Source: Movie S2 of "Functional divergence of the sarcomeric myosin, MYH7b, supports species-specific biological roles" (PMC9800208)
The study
The authors made recombinant motor domains (subfragment 1, S1) of human MYH7b, python MYH7b and, for comparison, human β-cardiac/slow skeletal myosin (β-MyHC), and compared their motor properties with biochemical and biophysical assays.

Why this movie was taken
It is the human MYH7b example of an unloaded in vitro motility assay; there are no cells. S1, made in mouse C2C12 myotubes and carrying mouse light chains, is fixed to a coverslip through a C-terminal tag that binds PDZ; inactive heads bound to actin were spun out beforehand. Rabbit skeletal actin filaments labelled with rhodamine–phalloidin (white) lie on top, in buffer with 3 mM ATP and methylcellulose. Only actin is visible; the myosin is unlabelled. Single panel, fluorescence, 100× objective, 25 °C, 1 frame per second for 30 s; a clock is printed at upper left. Playback 7×, so recorded frames are repeated. Scale bar 10 µm.

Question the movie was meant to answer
What do actin filaments do on a surface of human MYH7b S1 with ATP, and if they move, how fast and how uniformly?

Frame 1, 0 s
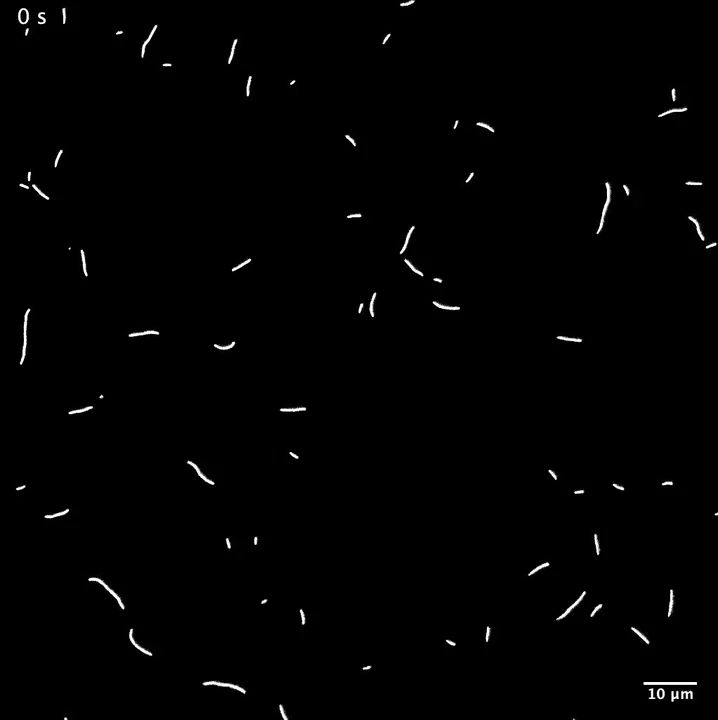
Actin filaments lie on a carpet of human MYH7b motor heads, the simplest version of the sliding that powers muscle. Each unseen S1 head is tethered by its tail end, with its actin-binding face free; the anchored motor should stay put while actin moves. From other myosins we know the cycle: ATP releases a head from actin, hydrolysis re-primes its lever arm, and rebinding with phosphate release swings the lever to push the filament, pointed end leading. With no load, speed is usually limited largely by how quickly attached heads let go, often set by ADP release, so the movie will test how fast, and how evenly, MYH7b completes this cycle.

At time zero the filaments are held in the thin focal layer at the surface, by heads, methylcellulose crowding, or both. They range from specks near 1 µm to filaments about 10 µm long, well separated and pointing every way, so neighbours should rarely interfere and no flow alignment is evident. Many are gently bent, which actin's known flexibility or uneven head attachment could explain. A single frame cannot separate gliding from rigor-like binding, nor reveal polarity; ATP is present, so cycling may already be under way.

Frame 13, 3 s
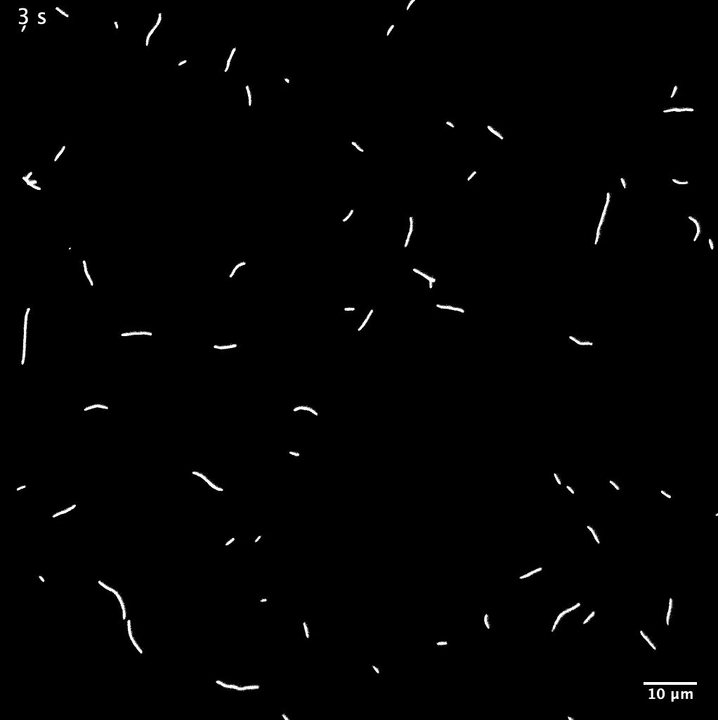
MYH7b heads are driving actin, so the ATPase cycle is running, but unevenly. Several 4–8 µm filaments advance along their own axes second after second, covering roughly 1.5–3 µm in 3 s, or about 0.5–1 µm/s. Neighbours go different ways, and two long filaments glide almost end to end toward each other, which rules out bulk flow or stage drift; each filament's polarity probably sets its heading.

Other filaments hardly advance. One of the longest, about 10 µm, straightens without net travel, perhaps because slow-releasing or inactive heads hold it, or too few active heads engage it. Length alone does not explain this, since another of similar length glides about 2 µm.

Several of the shortest filaments swing through large angles while moving little, as expected if very few heads hold them and thermal motion turns them; methylcellulose would keep them near the surface. In two places filaments now meet or overlap, so neighbours interfere more than I expected.

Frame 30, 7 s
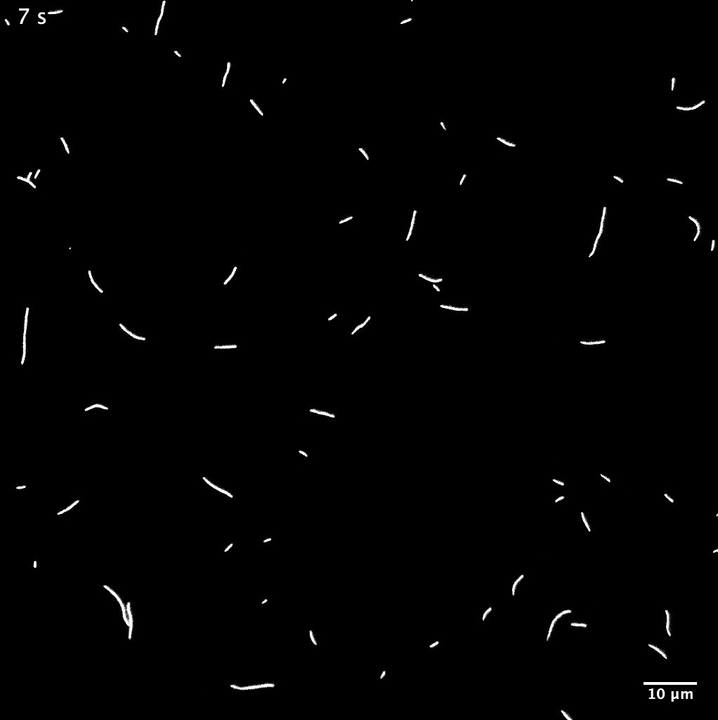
MYH7b heads keep sliding actin at a similar pace, so their cycling looks sustained. Steadily gliding filaments of about 4–9 µm cover roughly 2–3 µm in 4 s, or 0.5–0.8 µm/s, near the middle of the earlier range. Several bend at the front and the rest of the filament follows, probably because the free tip flexes thermally before the next head captures it.

Some filaments stay held, and a working one has joined them. The 10 µm filament and a small arc keep position and shape, while another 9 µm filament glides about 2.7 µm. A filament of 4–5 µm that had glided about 2.8 µm in the first 3 s then stops dead with a kink near its middle and moves only 0.1 µm by 7 s. Active heads had been moving this filament, so such an abrupt stop favours it running onto a strongly bound, perhaps inactive, head over too few heads. Very short filaments still swing widely, some with modest net travel.

The two approaching long filaments now overlap side by side after moving in opposite directions, so contact has not stopped them. Elsewhere a crossed pair separates, but one tangle stays put while its arms rearrange.

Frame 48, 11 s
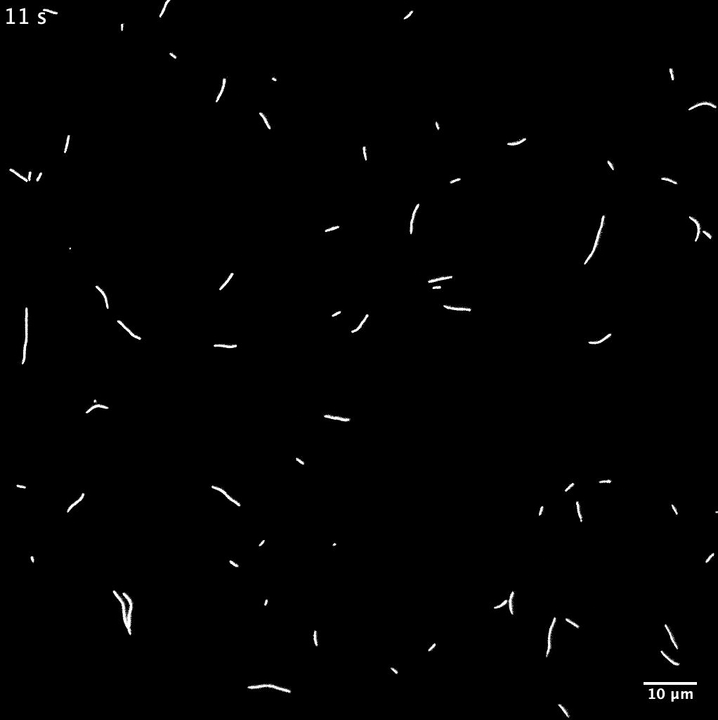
MYH7b cycling continues without visible fading: steady gliders still cover about 2–3.5 µm in 4 s, or 0.5–0.9 µm/s. One hooked filament, about 7 µm long, moves straight-end first, and its curved rear is drawn out along the path already taken. The leading tip seems to set the track, with heads behind it keeping the filament largely on that line.

The slower filaments now look less like a simple stalled class. The 10 µm filament, the kinked one and the small arc remain anchored, but two others of about 4–6 µm creep only 0.6–0.8 µm. Working heads probably pull against varying numbers of slow-releasing or inactive heads. Brief bending at one end of the 10 µm filament suggests that its tip is free while its body is held.

The overlapping long pair keeps sliding in opposite directions, so contact does not jam it, and the tangle begins to open. Very short filaments swing repeatedly; some travel 3–4 µm, so few attached heads need not mean no transport.

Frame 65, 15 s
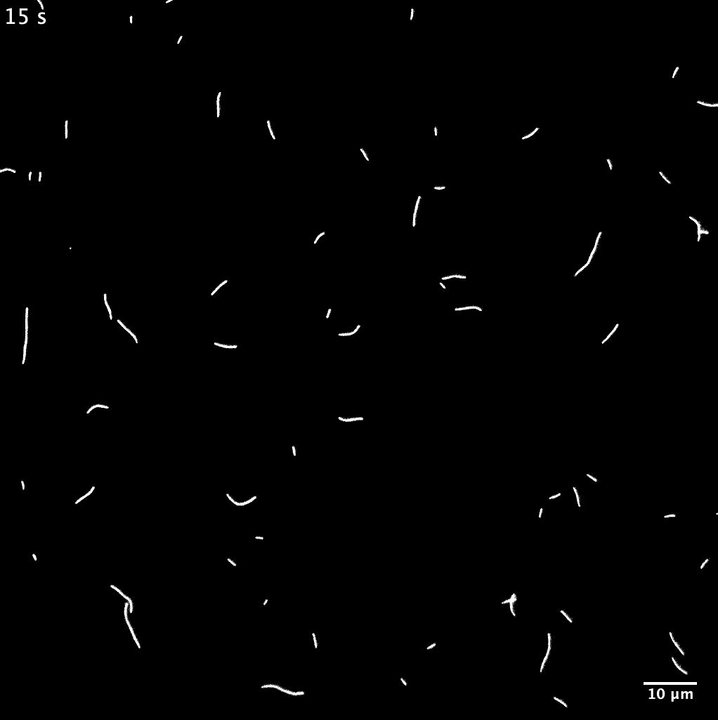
MYH7b heads keep cycling at an unchanged rate: filaments of about 4–9 µm glide roughly 2–3 µm in 4 s, or 0.5–0.8 µm/s, and the 9 µm filament matches shorter ones. Above a few micrometres, extra heads apparently add hold but not speed, as expected if head detachment sets the pace, although attachment rate also contributes in other myosin assays (PMC8560993). One filament of about 5 µm manages only about 1.5 µm, so intermediate drag persists, while the 10 µm filament and the small arc stay anchored.

Tip steering is clearest in a 6 µm filament whose leading end turns sharply; its body then follows into a U. The long antiparallel pair has almost finished passing, with only a short overlap left.

A collision coincides with a stall. A 4 µm filament that had been gliding at about 0.9 µm/s meets one of about 2.6 µm around 11–12 s; the two overlap into a compact cross, and the longer one stops. Contact may have stopped it, or it may have met an inactive head there. The older tangle, by contrast, has come fully apart into a longer filament that glides away and two very short ones. Three of the smallest specks vanish, two having appeared only around 11 s, probably because tiny filaments held by few heads drift through the focal layer; a short filament has also become caught on a curved neighbour.

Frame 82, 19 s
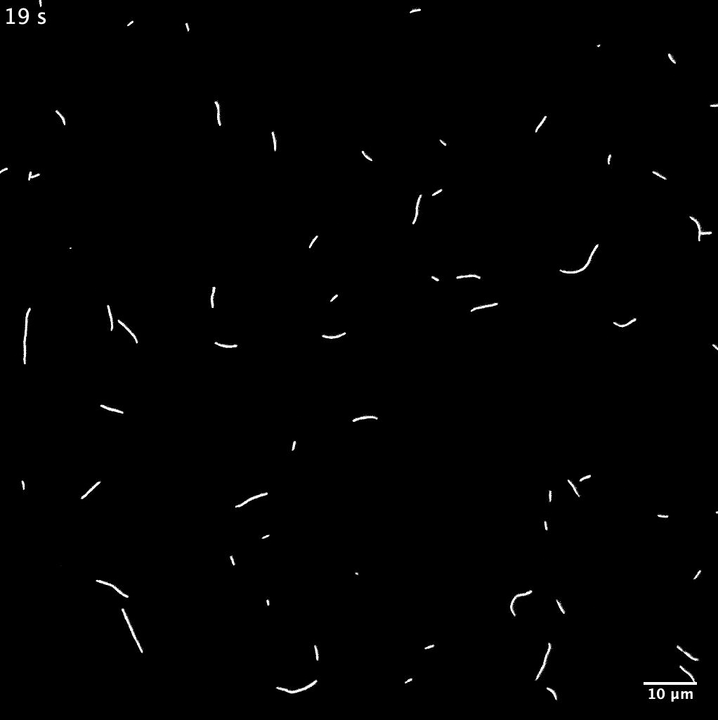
MYH7b heads go on cycling at the same pace: filaments of about 4–9 µm glide roughly 2–3 µm in 4 s, or 0.5–0.75 µm/s, with no sign of ATP running low. The 9 µm filament again shows tip steering: its front turns sharply while its rear advances a matching 2.3 µm or so. The U-shaped filament draws its body round the bend and nearly straightens.

Holding proves reversible, and also newly acquired. The kinked filament, still for about 12 s, starts again at 15–16 s in its former direction, straightens and covers about 2.8 µm. The long antiparallel pair has separated: one partner continues about 3 µm, but the other covers only about 1 µm, mostly in the first second, then almost stops. So a working filament can stall without a neighbour touching it, probably on encountering slow-releasing or inactive heads, and can be released again. The 10 µm filament and small arc remain anchored, while another filament of about 5 µm flexes with little net travel.

The compact cross opens into a hook as the shorter partner slides over its stalled neighbour until the two lie almost end to end, looking like one bent filament of 6–7 µm. The short filament caught on its curved neighbour pivots but stays attached.

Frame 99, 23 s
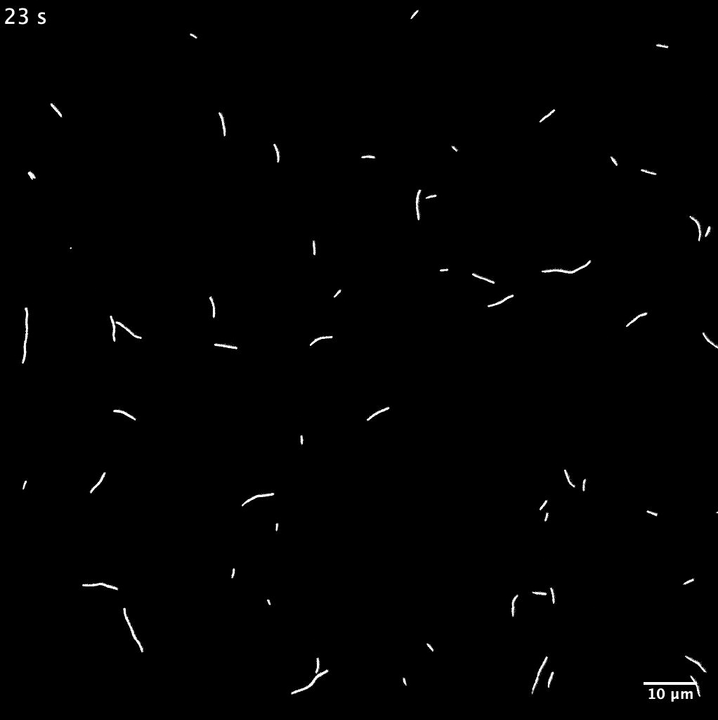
MYH7b heads still cycle at much the same pace, with most filaments of about 4–9 µm gliding roughly 2–3.4 µm in 4 s, or 0.5–0.85 µm/s. The 9 µm filament runs at about 0.8 µm/s as its body follows the tip.

The colliding pair comes apart. Between 20 and 21 s the hook divides at its bend into pieces of about 4 and 2.6 µm. These match the two filaments that met around 11–12 s, so the partners are parting and the actin need not have broken. The shorter one moves off, whereas the longer, which had been gliding at about 0.9 µm/s before they met, stays put even with its neighbour gone. Contact alone therefore does not hold it; slow-releasing or inactive heads beneath it are likelier.

The long partner that stalled after passing remains stopped, as do the 10 µm filament and the small arc, so holding lasts for seconds. The short filament caught on the arc has just come free.

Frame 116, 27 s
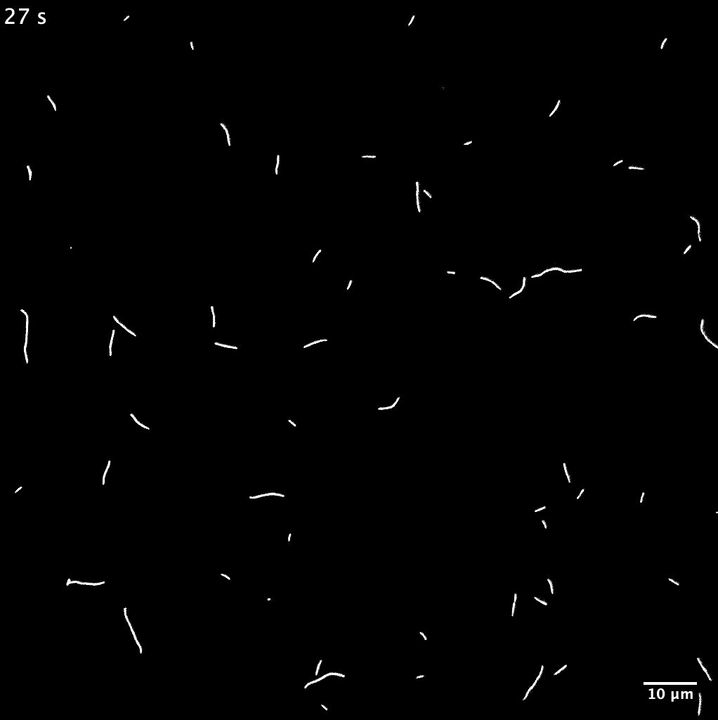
MYH7b heads keep cycling close to the end of the recording without slowing clearly overall, but not uniformly. Most gliders cover about 1.5–3.5 µm in 4 s (0.4–0.9 µm/s), while one 5 µm filament that barely crept during the first 11 s covers about 4 µm, near 1 µm/s, its leading tip turning sharply in the last second. The 9 µm filament manages only about 0.5–0.6 µm/s, against 0.8 before. One filament's speed can therefore vary, perhaps as the mix of working and slow-releasing heads beneath it changes.

Another held filament is released. One of 5–6 µm, nearly motionless from about 13 s, begins to move again around 25–26 s in its former direction, gaining about 1.1 µm by 27 s. A neighbour slides past its end at about this time, so a nudge is possible, but loss of one holding head would look the same. The long stalled partner, the 4 µm filament from the collision and the small arc stay put, and the 10 µm filament is still held while its ends flex.

A filament of about 7 µm slides some 3 µm and reaches a very short, nearly stationary neighbour only at 27 s. The short filament that came off the arc touches the arc's end again before separating by 27 s, so its earlier release was only temporary.

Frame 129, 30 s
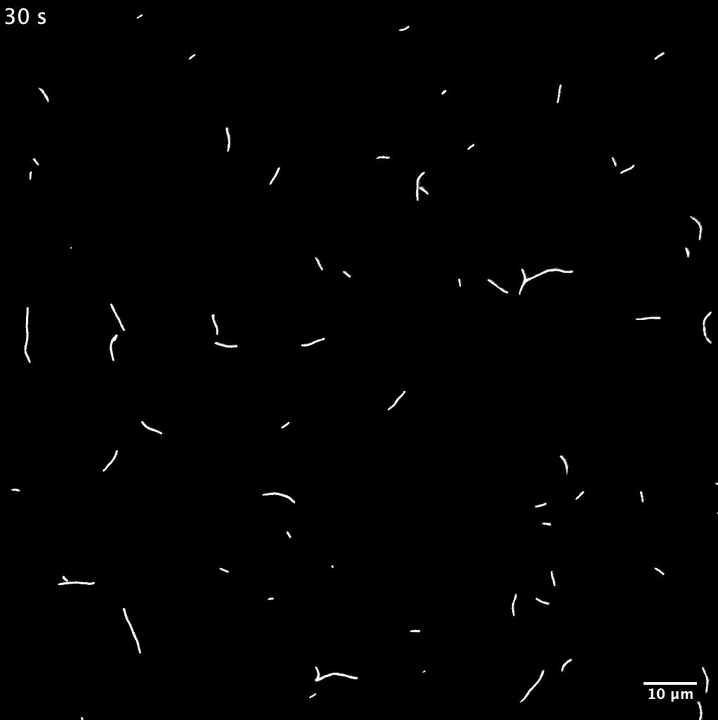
MYH7b heads are still cycling at 30 s: in these last 3 s, most gliders of about 4–9 µm cover 1.5–2.6 µm (0.5–0.85 µm/s), so 3 mM ATP sustains sliding with no clear rundown. The movie's answer is sustained but uneven transport. The filament released around 25 s is back to about 0.7 µm/s. The 10 µm filament flexes only at its ends, the small arc, the long stalled partner and two 4 µm filaments stay put, and others creep at 0.2–0.4 µm/s. Slow-releasing or inactive heads remain the likeliest cause, though unlabelled myosin leaves this untested.

Between 28 and 29 s two very short filaments of about 1.2 µm, left from the early tangle and in contact again since about 19 s, part once more: one stays where it has been since 0 s, and the other moves off. Their touching ends looked like one filament, so this is separation and gives no sign of breakage. The 9 µm filament runs into a shorter one, making a temporary-looking Y, yet both keep advancing, and the 7 µm filament slides on past the very short neighbour it met at 27 s. A speck appears away from any filament and another brightens, supporting the idea that tiny filaments drift in and out of the focal layer.

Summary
Tethered MYH7b heads turn ATP hydrolysis into lever swings that push actin, while the heads stay put. Cycling is evident by 3 s and continues to 30 s, with at most slight slowing (median speed of moving filaments over 3.5 µm: about 0.6 µm/s early, 0.5 µm/s late). An 8–9 µm filament travels about 21 µm, averaging 0.7 µm/s. The 9 µm filament runs at roughly 0.6–0.8 µm/s, with spells of 0.4–0.5. Free tips bend and bodies follow, so newly engaged heads apparently set the track. Two long filaments slide past each other in opposite directions (overlapping from about 4 to 15 s), which rules out flow.

Transport is uneven. A 10 µm filament, a small arc and a 4 µm filament stay anchored throughout, one long partner stalls from about 16 s, and others creep at 0.2–0.4 µm/s. Holding begins and ends: a kinked filament of 4–5 µm glides, stops at 3–15 s, then glides on. Heads that release slowly or are inactive probably supply the hold. Very short filaments swing, as weak tethering predicts. Two apparent splits (20–21 and 28–29 s) are touching filaments parting; no break is seen.

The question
The movie answers this clearly for movement and partly for speed and uniformity. Actin does glide on human MYH7b S1: the headings differ, motion follows each filament's axis, and displacement accumulates across 0, 7, 15, 23 and 30 s. Steady gliders of about 4–9 µm mostly run at 0.5–0.9 µm/s, occasionally near 1 µm/s, consistent with a published average of 0.60 ± 0.06 µm/s for wild-type human MYH7b S1 (PMC10141508). Motion is not uniform: filaments over 3.5 µm are nearly still (below 0.15 µm/s) in about a fifth of 4 s intervals, and held, creeping and intermittent filaments coexist with smooth gliders.

One field cannot give a population speed or a reliable moving fraction. With the myosin invisible, the movie cannot show why filaments stall. The companion β-MyHC field has faster movers (median about 1.1 µm/s) but many stuck filaments too, and in the python MYH7b field most long filaments are stuck; single fields do not settle the comparison.

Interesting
1. Holding can be reversible. The kinked filament pauses for about 12 s, then covers some 11 µm by 30 s; another of 5–6 µm pauses from about 13 to 25 s, then returns to 0.7 µm/s. The restarts are quite certain; their cause is not. Saturating ATP dissociates MYH7b heads from actin at about 520 per second (PMC10141508), so holds of seconds suggest inactive heads more than normal cycling. Measure pause durations while varying ATP and adding unlabelled blocking actin, which raised the moving fraction in skeletal myosin assays (PMC6494787).

2. Collisions rarely stop filaments, but one coincides with a lasting stall. A 4 µm filament gliding at about 0.9 µm/s meets a 2.6 µm one at 11–12 s and stops. It is still held at 30 s, 9 s after the partner left. Long antiparallel filaments pass freely, so I suspect an inactive head at that spot, not the contact. Two-colour actin and repeated passes over the same spot would test this.

3. Running speed shows no clear dependence on length above about 4 µm, yet tiny filaments swing and sometimes vanish. This fits detachment-limited speed with few heads holding short filaments, although attachment rate also affects speed in other myosin assays (PMC8560993). I am moderately sure, but methylcellulose complicates it. Varying S1 density and methylcellulose, then fitting speed against length, could estimate the duty ratio.

